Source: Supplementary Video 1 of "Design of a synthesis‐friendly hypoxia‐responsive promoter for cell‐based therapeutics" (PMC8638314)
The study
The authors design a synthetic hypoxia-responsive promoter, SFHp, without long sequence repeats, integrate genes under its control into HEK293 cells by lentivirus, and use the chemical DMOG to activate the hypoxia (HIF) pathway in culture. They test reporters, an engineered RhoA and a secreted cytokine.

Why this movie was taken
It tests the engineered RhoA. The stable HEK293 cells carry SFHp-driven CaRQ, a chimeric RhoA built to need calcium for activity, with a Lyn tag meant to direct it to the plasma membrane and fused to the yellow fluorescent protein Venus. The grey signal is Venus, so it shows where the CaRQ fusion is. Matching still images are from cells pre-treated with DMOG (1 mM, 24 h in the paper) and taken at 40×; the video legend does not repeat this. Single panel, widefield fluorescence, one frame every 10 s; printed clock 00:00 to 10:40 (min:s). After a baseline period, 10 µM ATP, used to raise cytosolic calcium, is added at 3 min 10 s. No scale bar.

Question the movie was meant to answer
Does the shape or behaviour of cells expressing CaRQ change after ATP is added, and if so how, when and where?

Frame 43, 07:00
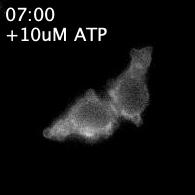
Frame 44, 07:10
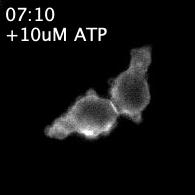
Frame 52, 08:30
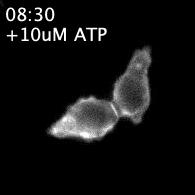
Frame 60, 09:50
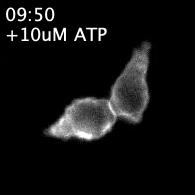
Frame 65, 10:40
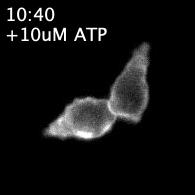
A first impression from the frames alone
CaRQ-rich plaques persist on one margin after the cell starts to relax, near the site that was bright at the start. Seen: the bright patch present from 00:00 becomes an intense bar by 07:10. A second bar lies nearer the contact, and by about 09:20 the two are separated by a thinner, dimmer rim. Both remain sharp at 10:40, although the broader cell has lengthened again and its free end has dimmed. The narrower cell has no equivalent. Inference: if this were only membrane folded by contraction, some unfolding would be expected as the cell re-extends. A lasting membrane reservoir, a stable polarity site or a self-reinforcing RhoA–myosin patch would outlast contraction. Refocusing at 07:10 and display saturation prevent a claim that CaRQ was recruited.

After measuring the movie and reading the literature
Bright edge bars last while cell partly relaxes
In one of the two cells filmed, two bright bars of a membrane-anchored RhoA fusion remain on one edge until the end, but that cell has only partly relaxed, the bright spot slid along the edge, and the one bar that can be measured is no brighter than two to three layers of membrane could be.

The test that would decide this, a ratio of Venus to an inert membrane marker through full re-spreading, cannot be run: there is one channel, one movie, and the bars are in one of two cells. What follows is about that cell.

After ATP it contracts and blebs, and two bright bars of Lyn-anchored CaRQ-Venus mark its lower free margin until the end. They are real. Bar 1 is present in all 22 frames from 07:10. Although its core is clipped, simulated dimming shows that even a 5-10% loss would have been measurable; none was seen, while the free end dimmed by 12%. This counts against simple unfolding.

Much else in the first reading changes. The brightness jump at 07:10 is mainly refocus, and clipping starts there. The patch did not stay put: it slid from about one fifth to 0.45 of the contact-to-tip distance, which a fixed polarity site would not do. The lobes are already distinct by about 06:30. Bar 2 fades, then returns. The narrower cell lacks comparable absolute brightness, but relative to its own median its brightest point is similar, so the contrast between cells is weak.

The key argument was that folds should open as the cell re-extends. Relaxation is incomplete: a quarter of the lost length against the early baseline, about half against the frames just before blebbing. At 10:40 the cell is as long as it was at 07:10. Bar 1's dim shoulder does shrink as the cell lengthens (rho -0.95 in 14 linked frames), which fits slow unfolding or the dimming neighbour. Persistence therefore does not separate folding from a RhoA-myosin patch.

One internal standard exists. The cell-cell contact, two membranes, is 1.45-1.92 times a single rim, loosely near two; unclipped bar 2 is 1.07-1.39 times the contact. Two to three membrane layers would account for it if the display is linear. Bar 1 has only a lower limit.

I favour ordinary membrane crowding at a contracted edge, at about 0.65. Folding itself is inferred, not seen, and true enrichment is not excluded.

The paper reports only blebbing. Figure 3E shows these cells with the bars, undiscussed; one 200 s arrow marks this margin. The nearest opened work is the rear membrane reservoir that reinforces RhoA in migrating cells (PMC6863396). What remains new is a description in one cell, with no mechanism shown.

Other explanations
1. True CaRQ enrichment or self-reinforcing RhoA-myosin patch, about 0.15. Tests needed: membrane ratio, myosin, FRAP; none can be run. For: core of bar 1 does not dim while the free end does. Against: bar 2 is within two to three membrane layers; the Lyn anchor gives no reason for activity-dependent accumulation (inference); similar relative prominence in the narrower cell weakens the claim of a special site.
2. Specialised lasting membrane reservoir (caveolae, stable folds), about 0.15. For: holds for 3.5 min; PMC6863396 shows such a feature elsewhere. Against: full re-spreading was not filmed, so outlasting contraction is untested. It differs from the best explanation only in what holds the membrane.
3. Fixed polarity site present from the start, about 0.03. For: a patch is there at 00:00 and can be tracked. Against: it slides from about 0.2 to 0.45 of the contact-to-tip distance.
4. Focus and display artefact alone, about 0.02. For: both are real. Against: outline stable for 22 frames; unclipped bar 2 in the same frames.
5. Bleb retraction scars, not separately scored. Lower-margin bulges occur in frames 36-43 and the paper's 200 s panel has an arrow at this margin, but no single bleb could be followed into a bar; not excluded.

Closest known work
Nearest: PMC6863396 (opened at passages). Caveolae gather at the low-tension rear of migrating cells, can act as a membrane reservoir and reinforce RhoA signalling. Same: membrane-linked enrichment at a contractile edge that may persist. Differs: cells in 3D matrix; caveolin, tension and RhoA were measured. Left as new: only a picture, in one HEK293 cell, of CaRQ-Venus bars that slide and then hold during partial relaxation.
PMC4544565 (opened at passages): ATP causes blebbing and transient peripheral vinculin clusters at high-traction sites, disassembly about 99 s. Differs: vinculin, osteoblasts, small clusters.
PMC5309899 (opened at passages): light-driven RhoA contraction, fully reversible; no lasting edge plaques in the passages read.
PMC4592971 (opened at passages): peripheral RhoA activity by FRET ratio, reversible; activity, not amount.
PMC5425256 (opened at passages): Rho-ROCK contraction and blebbing, background only.
Abstracts only: PMC7817837, PMC8942371, PMC4766498. The original CaRQ paper was not found.

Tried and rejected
Refocus as the whole cause: rejected. Fixed-site memory: rejected by the slide. Clipping hiding a 10% fall of bar 1: rejected by simulated dimming. Total-signal drift, including the 4% step down at frame 60: normalising did not remove the bars. My own first statement that the cell regained only about a quarter of its length: narrowed, since it is about a half against the pre-bleb frames 34-36. My first use of the narrower cell as a clean negative: withdrawn for relative brightness. Tracing blebs into bars: inconclusive. Rim p99/median in a check was dropped because the contact contaminates it. Area recovery was dropped as unreliable across thresholds.

